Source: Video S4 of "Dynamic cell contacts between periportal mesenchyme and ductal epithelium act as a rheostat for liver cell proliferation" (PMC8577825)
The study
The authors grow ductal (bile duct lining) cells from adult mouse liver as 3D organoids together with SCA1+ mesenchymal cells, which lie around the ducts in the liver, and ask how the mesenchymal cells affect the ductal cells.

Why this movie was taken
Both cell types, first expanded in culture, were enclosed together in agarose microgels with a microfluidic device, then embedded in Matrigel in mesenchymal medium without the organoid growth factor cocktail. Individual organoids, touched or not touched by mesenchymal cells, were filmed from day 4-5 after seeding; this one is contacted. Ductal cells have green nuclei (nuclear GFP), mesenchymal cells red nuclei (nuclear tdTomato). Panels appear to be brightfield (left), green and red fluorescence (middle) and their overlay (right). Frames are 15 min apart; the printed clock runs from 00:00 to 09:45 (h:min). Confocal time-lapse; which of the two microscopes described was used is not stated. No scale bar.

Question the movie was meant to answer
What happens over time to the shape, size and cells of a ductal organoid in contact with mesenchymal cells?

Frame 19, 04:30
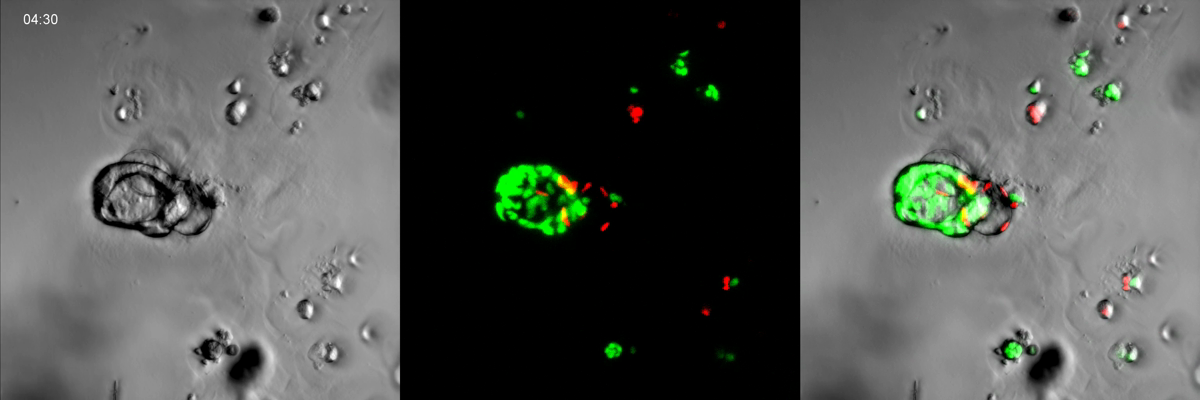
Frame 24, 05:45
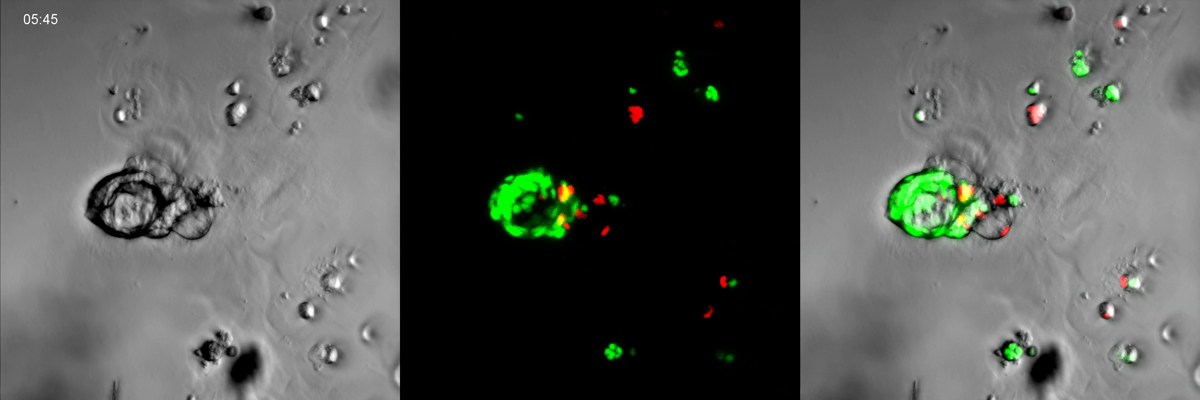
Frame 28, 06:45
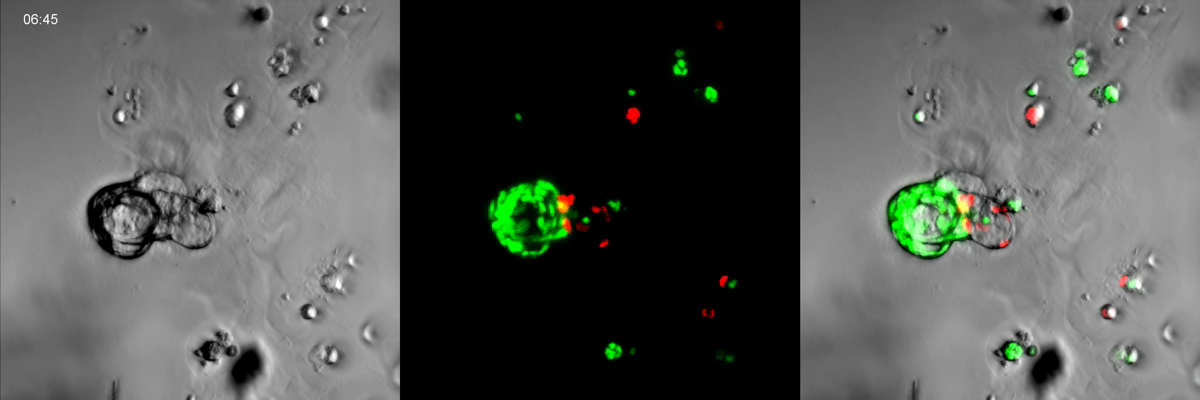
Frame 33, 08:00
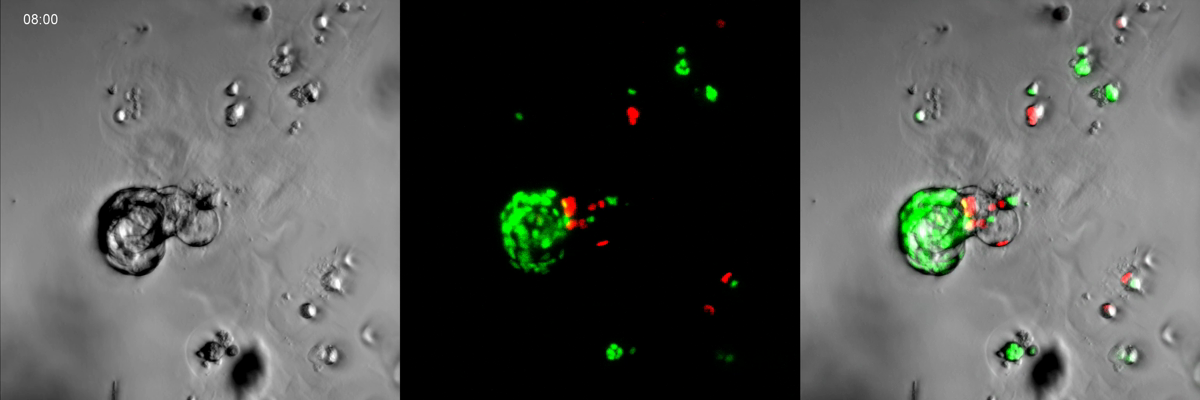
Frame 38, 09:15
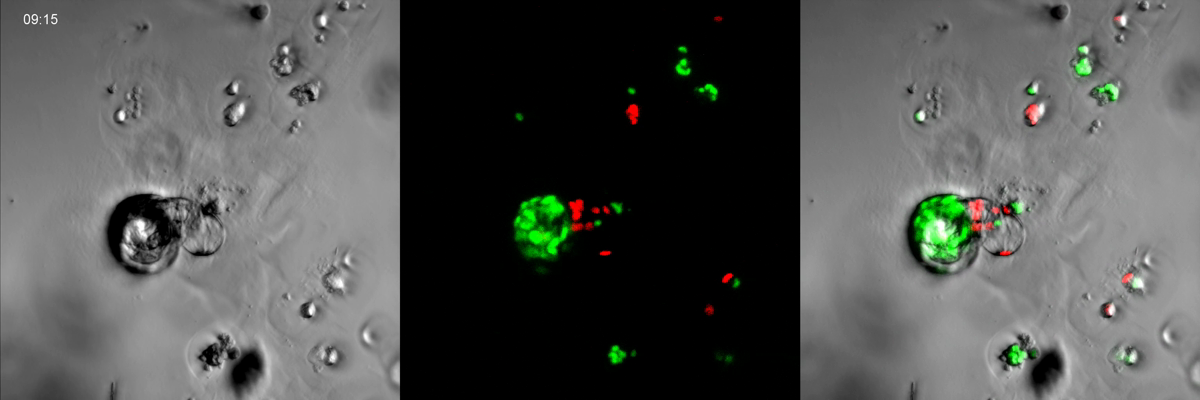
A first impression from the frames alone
The vacated lobe leaves a sac that rounds up and persists, with a flat mesenchymal nucleus in its wall. Frames: the outline left behind does not fall in after the epithelium leaves; it becomes a round, clear sac that lasts to 09:45, and a flat tdTomato nucleus follows its edge as it shifts. Inference: rounding suggests a closed boundary under some tension or pressure, perhaps a mesenchymal envelope or a basement-membrane shell. An elastic cavity in Matrigel could also remain open passively. If cellular, mesenchymal cells would have formed a sleeve around the duct cells that survives without them.

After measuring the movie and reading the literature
Collapsing duct balls leave a mesenchymal-rimmed clear sac
In both of the two filmed liver duct organoids that collapsed while touched by mesenchymal cells, a clear, rounded, thin-walled sac appeared beside the shrunken organoid with a flattened mesenchymal nucleus at its rim; what the wall is made of was not tested.

No membrane or basement-membrane label and no puncture test exist, so what the wall is, and whether it is sealed or pressurised, is untested. What can be seen is this.

When the duct organoid in this movie pulls in, the green epithelium leaves the tip of its right lobe (03:15-03:45), and the outline left behind opens into a clear, thin-walled, rounded sac that lasts to the end. Its exposed wall fits a circle of 17-19 px, later 20-22 px. A flat red nucleus, on the outer edge since frame 1, lies at the wall in 25 of 25 fitted frames, and from frame 21 is near-tangential in 19 of 20. Ductal nuclei lined this lobe before withdrawal; none is on the free wall afterwards, by a measure that does detect them earlier. The observation is confirmed.

It repeats in the one other contacted organoid that collapses (mmc6), so 2 of 2. There a large cyst collapses within one 15-min interval and its abandoned outline vanishes (edge strength 61.5 to 1.5, background 0.8). Five to six hours later a clear compartment opens between the compact duct ball and its single attached red nucleus, which lies flat on the far wall. That space cannot be a leftover hole. The non-contacted organoid (mmc7) shows none, but never retracts, so it is a weak control.

I favour a mesenchymal cover that has come away from the epithelium, at about 50%. Several results go against it. A second empty outline in the main movie has no red nucleus on its free wall; it shrank and was gone by about frame 35, as a bare matrix shell might. A round green body near the sac's inner side keeps a thin ductal wall possible. The signet-ring look in mmc6 would fit a vacuolated mesenchymal cell, which retained nuclear label does not exclude. The nucleus moved 33 px while distant matrix moved 2-3 px, but matrix beside the sac could not be tracked. The two sacs also arise differently, one by withdrawal and one late.

The paper reports wrapping and collapse; its Fig. 5E still shows the mmc6 gap without comment. Fig. 6 is a different co-culture. The nearest outside papers describe fibroblasts enveloping, compressing or dewetting from epithelium; in the passages I read, none reports an empty mesenchyme-rimmed sac. Only open papers were searched.

Decisive test: mesenchyme with a membrane reporter, laminin staining, and laser puncture. Two organoids are a lead, not a rule.

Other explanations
1) Giant vacuole or swelling blister of the mesenchymal cell itself, about 20%. For: signet-ring look and late inflation in mmc6. Against: in the main movie the space opens where the epithelium leaves; nuclear red is kept for hours, which speaks against lysis but not against a vacuole. Not excluded. 2) Thin ductal wall with the mesenchymal cell outside it, about 13%. For: thin ductal walls with few nuclei occur (start of mmc6; S5F-a); round green body near the inner side; nuclei out of plane. Against: no green on the free wall, with a working positive control. 3) Basement-membrane shell alone, about 10%. For: the nucleus-free upper outline. Against: no shell remains after the mmc6 collapse, though it could have been dragged in. 4) Passive hole in Matrigel or microgel rim, about 5%. For: microgels are said to persist; local gel strain not measured. Against: the mmc6 cavity closes within one frame and its sac forms hours later. 5) Focus or projection artefact, about 2%: the duct ball darkens and drifts out of focus late, but the sac rim and nucleus stay sharp and the sac recurs in mmc6.

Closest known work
Nearest: PMC8577825 (source, opened by keyword and figures): wrapping and collapse reported and one still shows the gap; what is left as new is the sac itself, its persistence and the nucleus at its rim, in 2 organoids. PMC10869726 (opened by keyword): fibroblasts enwrap cancer spheroids, and on release of confinement the fibroblasts dewet into a cluster; here the cover would stay and the epithelium leave. PMC10805323 (opened by keyword): fibroblast loops envelop mammary epithelium and apply force; no empty cover found. PMC10618488 (opened by keyword): fibroblast capsule actively compresses cancer cells; no fluid sac found. PMC10251150 (follow-up protocol, opened by keyword): collapse at high mesenchyme ratio, microgels persist; no sac found. PMC12350178 (liver assembloids, opened by keyword): portal mesenchyme surrounds ducts; no sac found. Nine searches of open papers returned no mesenchyme-rimmed empty sac after organoid collapse.

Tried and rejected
Passive matrix hole as the main account: weakened by the mmc6 outline loss; the differential motion in the main movie is weaker support because local gel strain was not measurable. Drift: far patches move a few px; patches overlapping organoid or debris gave unreliable shifts and were dropped. Outline/green-hull ratio in mmc7 (0.86-1.04) was crude and not validated, so not counted; absence there rests on viewing. I looked for a contacted organoid without a sac: the lower-left duct mass in mmc6 touches a red cell only from about frame 28, does not collapse, and leaves the field, so it neither supports nor refutes. First reader's 'survives without them' overstates: the sac stays joined to the organoid and red cluster at its base. 'Under tension or pressure' could not be tested.

